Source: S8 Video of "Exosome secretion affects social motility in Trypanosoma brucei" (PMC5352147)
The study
The authors study exosomes, small vesicles released by the procyclic (insect-stage) form of the parasite T. brucei, and test whether they influence social motility, the group migration in which parasites on semi-solid agarose move out from a colony as radial projections.

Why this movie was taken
It is one of a set in which different materials are placed near the tip of a projection and the parasites are filmed. Here the material is exosomes isolated from cells under heat-shock (37°C). The arrow labelled "HSE spot" marks where they were placed; HSE means heat-shock exosomes. The migrating parasites are wild-type cells (Lister 427). Single panel, greyscale microscopy at room temperature; no fluorescent marker is described. The printed clock runs from 00:00 to 17:02 hrs over 203 frames, so about 5 min per frame if evenly spaced. Scale bar 200 µm. The exact amount placed in this movie is not stated.

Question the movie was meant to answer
How do migrating wild-type parasites at the edge of a projection behave over time when exosomes from heat-shocked cells are placed there?

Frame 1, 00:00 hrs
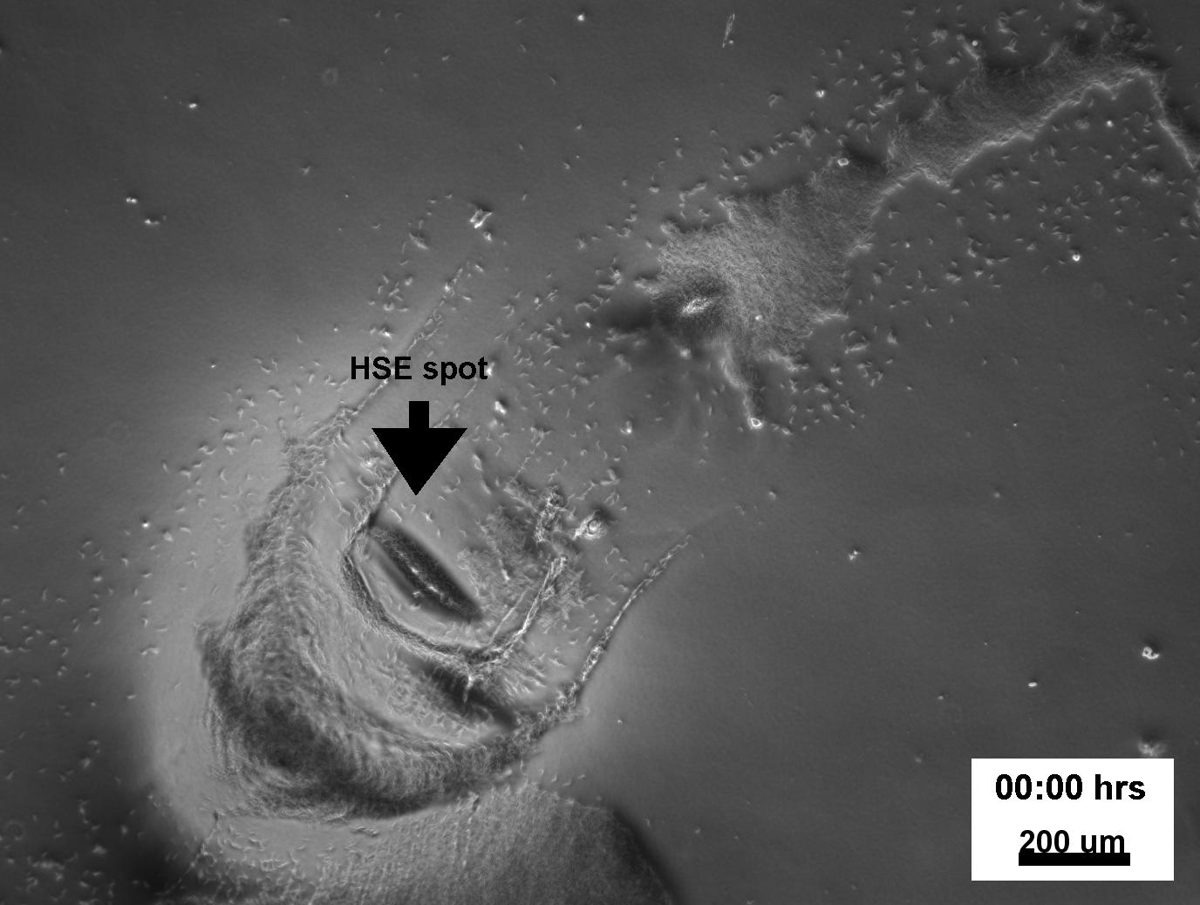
The actors are procyclic *Trypanosoma brucei*, the tsetse-midgut form, each driven by a flagellum attached along its slender body. On semi-solid agarose they swim in a thin surface film of fluid, and crowded cells advance together as radial projections. In other work, this social motility depends on cAMP signalling in the flagellum, and projections steer away from one another, so the cells sense signals from outside. Exosomes, small secreted vesicles, could carry such a signal. Here vesicles from heat-shocked cells are placed near wild-type migrants to see whether the parasites approach, ignore or avoid them.

At time zero the population is already split. Parasites form dense communities: a sheet with narrow extensions on one side of the spot, and a fan-shaped mass on the opposite side. Many single cells lie dispersed between and around them. Curved bands of packed cells partly ring the HSE spot, with a smoother zone inside. Because this pattern is present at the start, it probably reflects cells displaced by the applied fluid, and the dark slit a dent in the agarose, rather than a behavioural response. A still frame cannot show which way cells are swimming, and vesicles are too small to see, so their spread is unknown.

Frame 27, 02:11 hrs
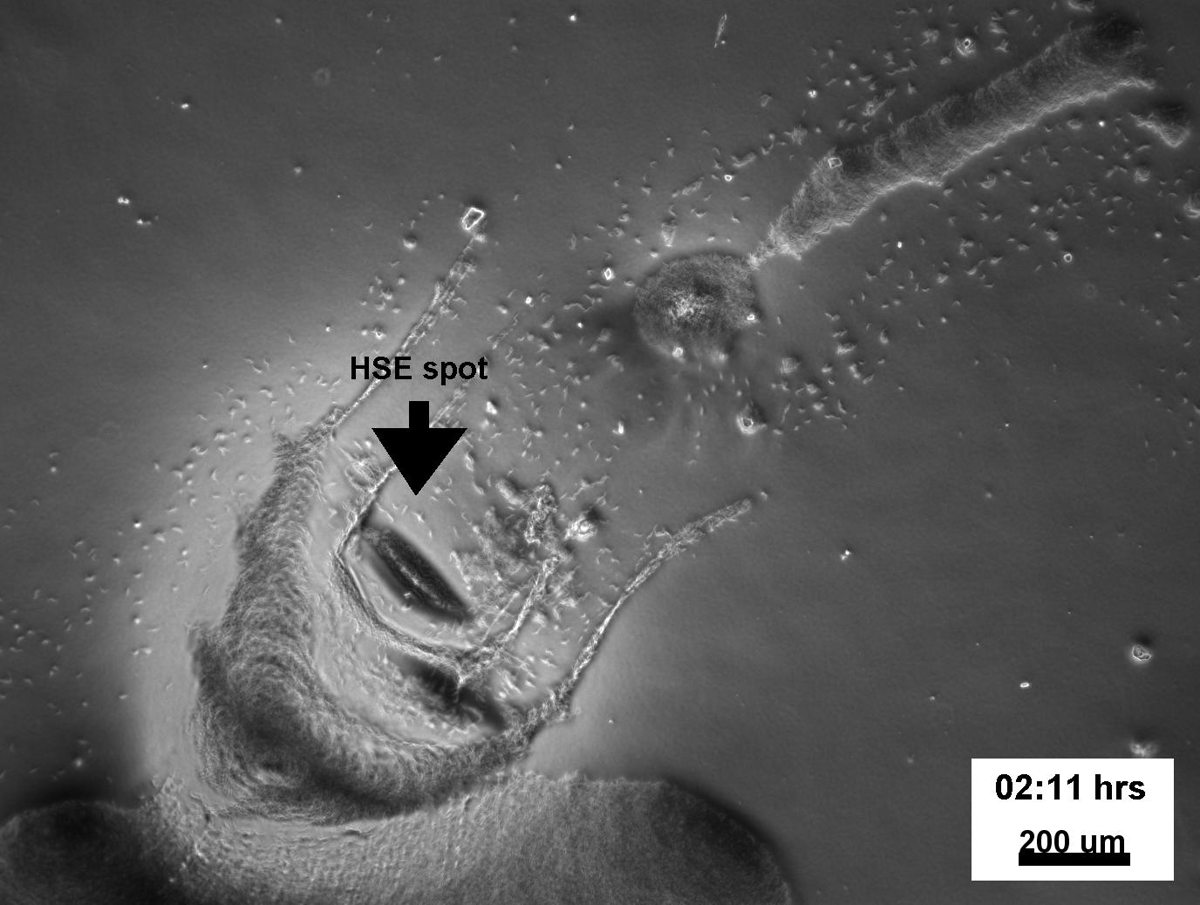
The parasites in the large community beside the spot are spreading sideways instead of advancing into the HSE zone. This mass is probably the projection tip. One flank has moved outward by roughly 200 µm, and from about 00:45 a second lobe swells on the other side. The middle, facing the spot, packs up against the crescent without crossing it. That rate, near 100 µm/h, is far below the 20–40 µm/s of a swimming trypanosome (PMC7987620), so it reflects collective expansion of the cell mass and its fluid. Vesicle-borne repulsion would fit, but so would the rim of cells and disturbed agarose acting as a physical barrier.

Parasites also run out along the zone's rim. The outer band's free end lengthens by about 120 µm, in a file only a few cells wide, and the arm on the far side of the spot thickens. They probably follow a fluid-holding edge in the agarose. Across the spot, the ragged parasite sheet gathers, mostly within the first hour, into a smooth-edged strip and a rounded cluster joined by a thin neck, probably through cell cohesion and surface tension. Most single parasites around the spot keep almost the same positions, so they are barely swimming and cannot yet show avoidance or its absence.

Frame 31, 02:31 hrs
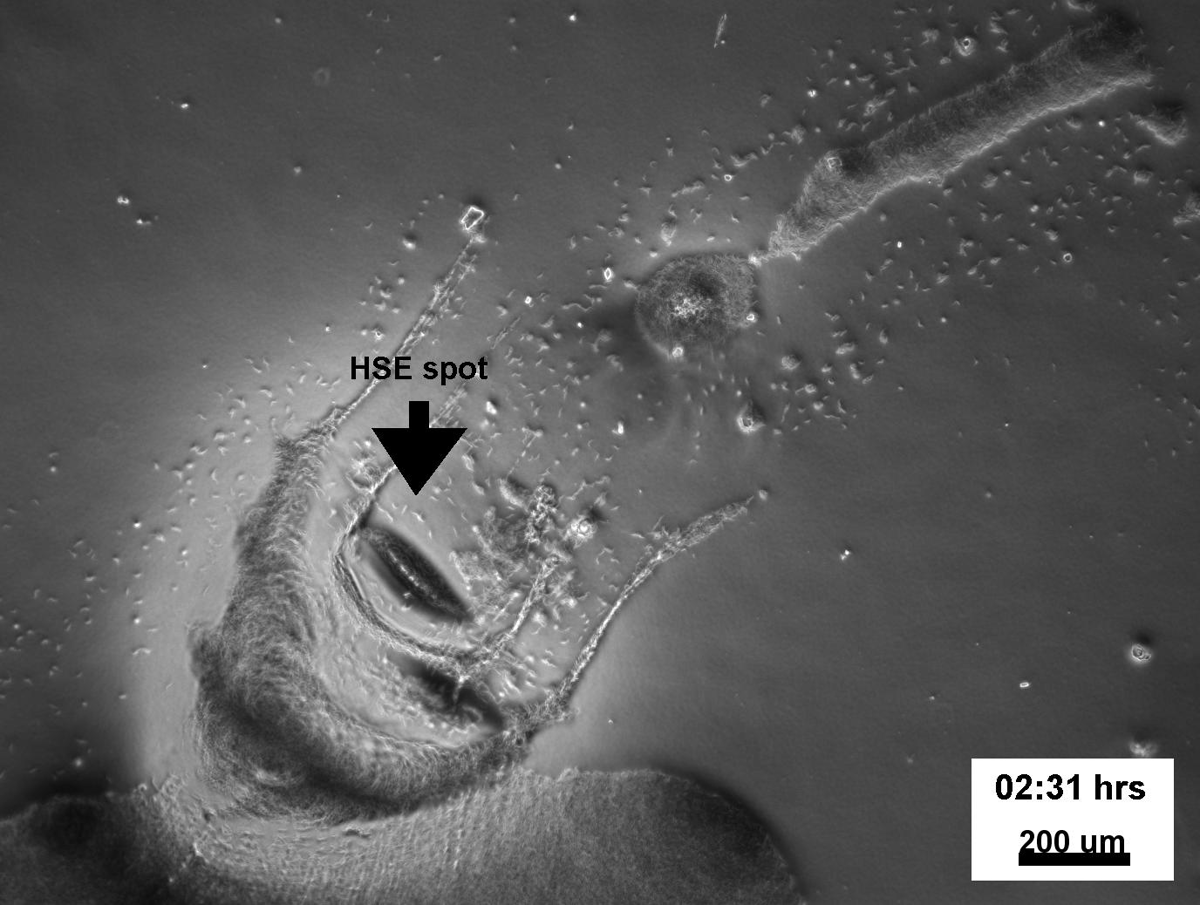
The large community keeps spreading around the HSE zone rather than into it, though only slightly over these 20 minutes. Both lobes bulge outward by perhaps 10 to 25 µm, while the parasites between them, facing the spot, remain behind the crescent of packed cells. Cells at the lobes probably meet less resistance there, whether that resistance is a chemical signal or the crescent and dented agarose. This interval cannot separate the two.

The outer band's end creeps on by about 25 µm and reaches a small particle, and a few of its parasites begin to bunch at its bend. The crescent stays joined to the community, and its packed cells keep changing places within a nearly fixed outline. Beside the slit, single parasites hold their positions from frame to frame, unlike the packed groups. They are probably stranded where the fluid film is too thin to swim in, or no longer swimming, so their presence says little about whether the material repels cells. Across the spot, the strip and rounded cluster remain linked by their thin neck, showing that the rapid early gathering has slowed.

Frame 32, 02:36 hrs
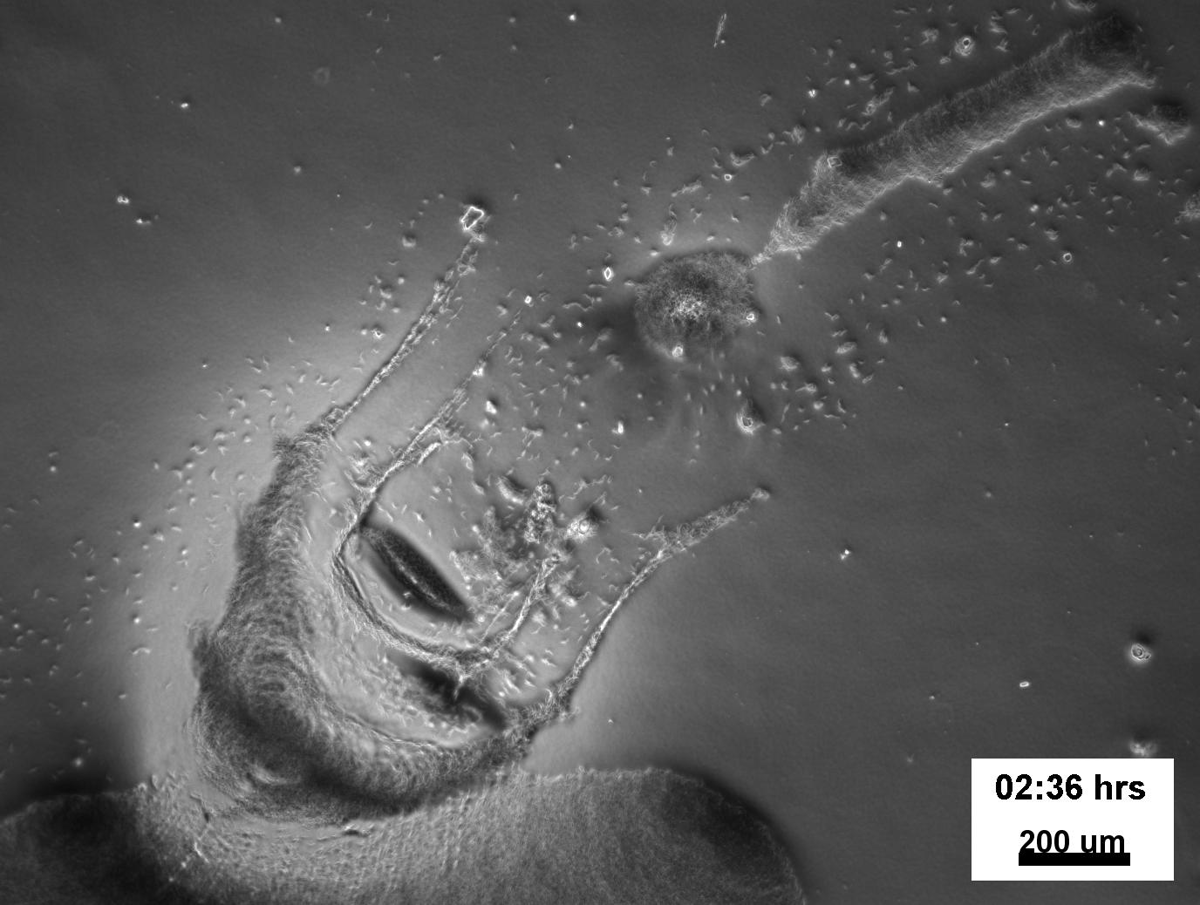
The parasite groups essentially hold their positions over these five minutes: both lobes of the large community, the crescent facing the spot, and the linked strip and cluster opposite keep their outlines. At the earlier rate of roughly 100 µm/h, a front would move under 10 µm in this time, so the pause does not show that spreading has stopped. Within the crescent, the fine curved texture has rearranged while its borders stay put, which suggests that packed cells are still beating and shifting against one another without a net advance.

The arrow and label have now been removed, exposing cells they covered. The inner band runs on past the slit as a narrow line with a short hooked branch; this is newly visible, not newly formed. The pocket where the exosomes were placed holds only sparse single parasites. That could reflect avoidance, but displacement by the applied fluid would leave the same pattern.

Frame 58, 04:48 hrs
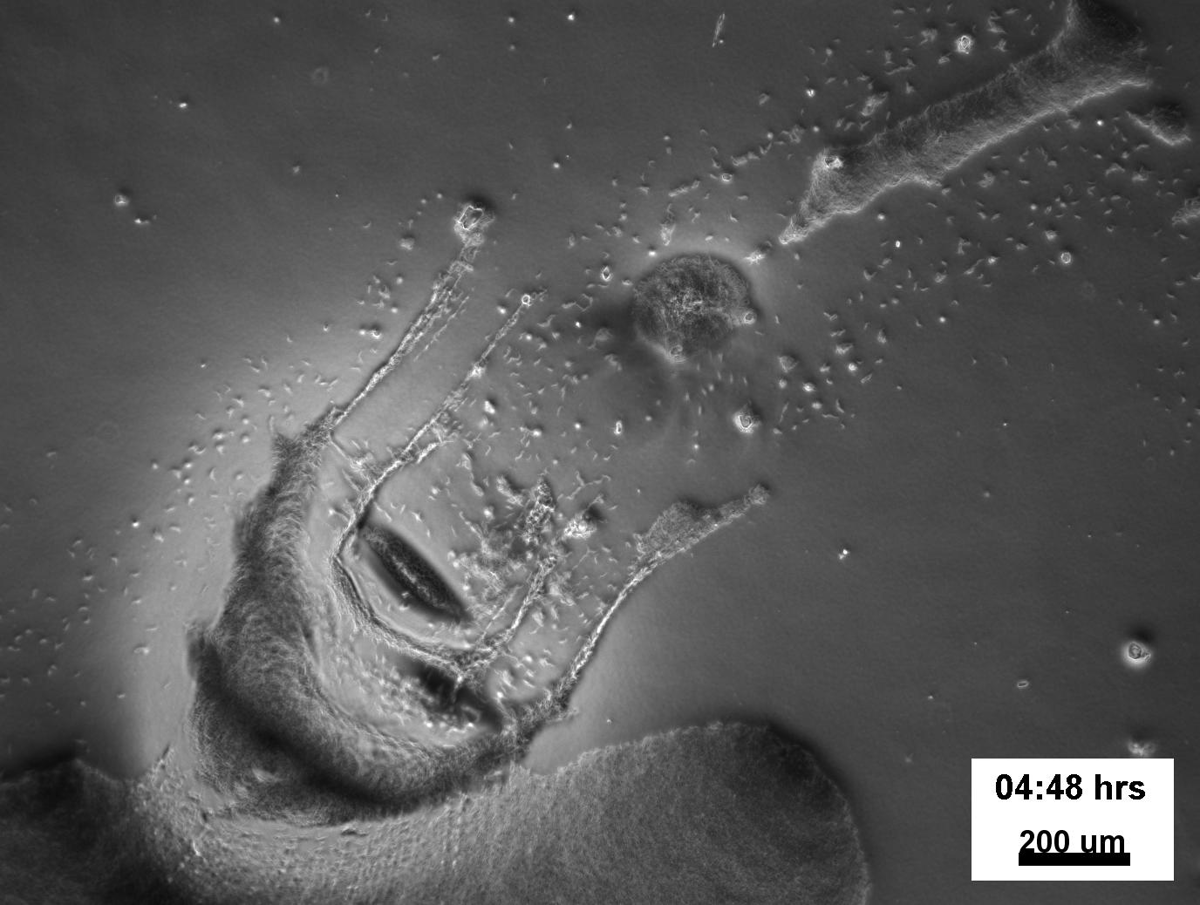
The large community's parasites keep expanding around the HSE zone, not into it. The lobe beside the outer band advances about 100 µm both sideways and forward past the crescent, and the other lobe perhaps 50 µm, while the middle stays behind the crescent. Sideways, near 50 µm/h, the faster lobe is slower than before. It advances along the outside of the zone without joining the band, which fits deflection by a signal but still allows a physical barrier.

Along that band, parasites collect near its tip, filling a bend on the side facing the pocket, mostly by about 03:40. Parasites in the arm on the far side of the spot likewise gather around a small crystal at its end. In other work, procyclic cells on such plates double in about 24 hours (PMC2813273), so this is probably recruitment or spreading of cells already there. It argues against strong repulsion of every motile cell, at least at the bend.

Across the spot, the neck thins and has parted by about 04:40, leaving a small clump behind, as the strip's tip pulls back and its far end flares. Cohesion or surface tension probably still pulls each group together.

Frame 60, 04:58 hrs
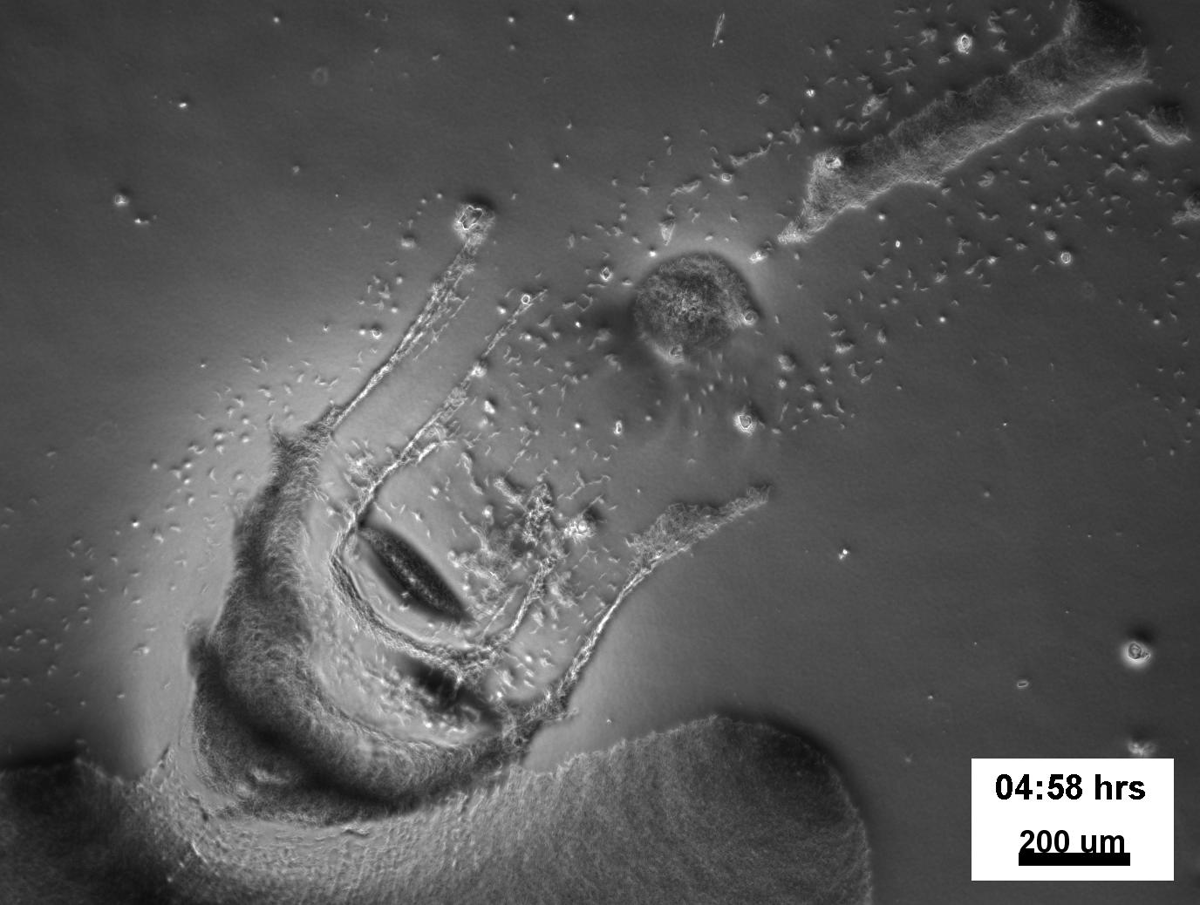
The large community is still swelling, but over these ten minutes the lobe beside the outer band fills out its shoulder by only about 10 to 15 µm, on the edge facing that band, while its outermost flank hardly moves. Parasites in the lobe are probably being redistributed by their own beating and by the fluid they share. The lobe is not simply sliding away from the HSE zone, although the gap between it and the band remains open and no group crosses it. This step is too small to tell attraction or repulsion from local filling.

At the band's tip, the packed parasites loosen slightly: the rounded end thins, and the filled bend becomes more ragged and creeps a little along its pocket side. This supports the earlier idea that cells already in the band are rearranging there, without proving where they came from. The crescent keeps its outline, and the strip and cluster stay separate, so their split has persisted so far.

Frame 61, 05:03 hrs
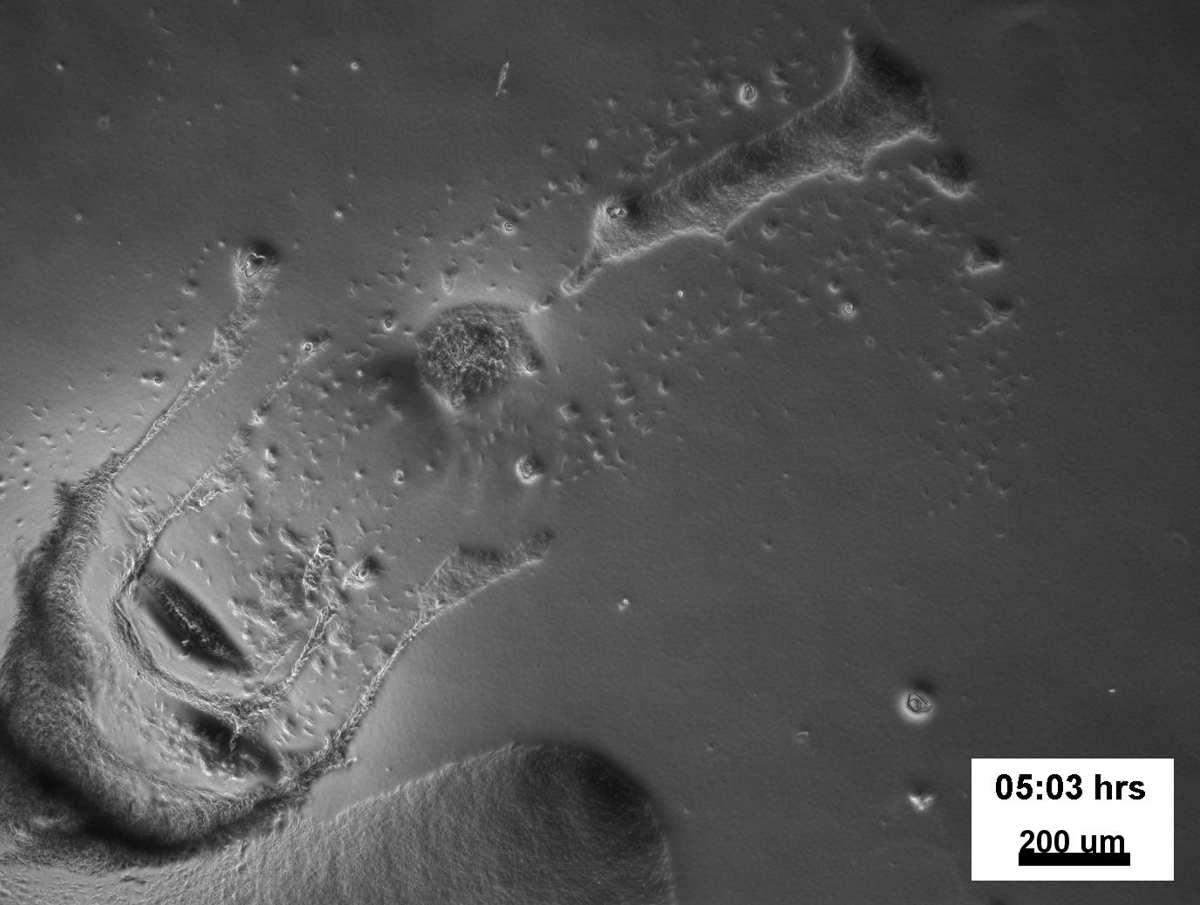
The parasite groups keep the same arrangement around the HSE zone. The whole scene is displaced by about 400 µm, with cells, slit and debris moving together, so the field was repositioned and this is not migration.

Relative to fixed debris, the lobe beside the outer band has advanced perhaps 30 to 50 µm, along its outer flank and leading shoulder, while the gap to the band stays open. That equals roughly half an hour of its earlier growth. The strip's near end and the head on the far arm also change shape more than in a usual five-minute step. The pause for repositioning may therefore have been longer than the clock shows, and a disturbance of the shared fluid or refocusing could add to it. I would not read it as a burst of exosome-driven repulsion.

The cells filling the band's bend look slightly more spread, and single parasites still occupy the pocket. The strip and rounded cluster remain separate. The strip's flared far end is now fully in view, with small satellite groups nearby that were mostly outside the earlier field. The opposite lobe has left the view, so its spreading can no longer be followed.

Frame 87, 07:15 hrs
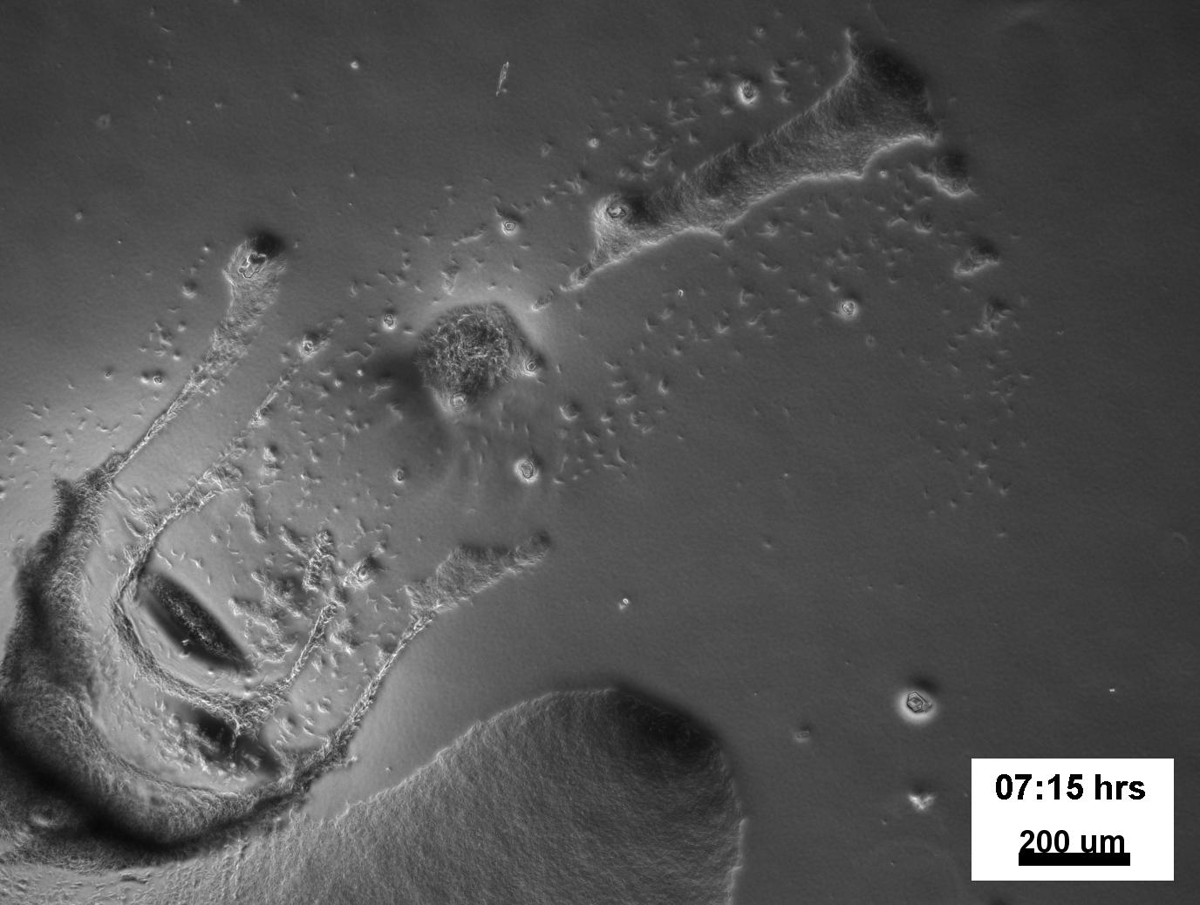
The large community keeps expanding by collective spreading, and the visible lobe now advances forward alongside the HSE zone as well as outward. Its outer flank gains about 130 µm and its leading edge about 100 µm at a fairly steady pace, near 50 to 60 µm/h. The jump at the repositioning was therefore not the start of sustained acceleration.

Near the crescent the lobe's edge barely moves, so an open wedge persists, and no parasite group crosses it. The distance from the lobe to the band's tip nevertheless shrinks from roughly 360 to 270 µm. This weakens a simple picture of retreat from the spot. Local avoidance, or a barrier holding the near edge, remains possible.

Parasites in the band's bend bunch slightly toward its base while the tip stays put. The crescent's opposite arm thickens toward its far end, probably through local gathering. Single cells still occupy the pocket, and the strip and rounded cluster remain separate.

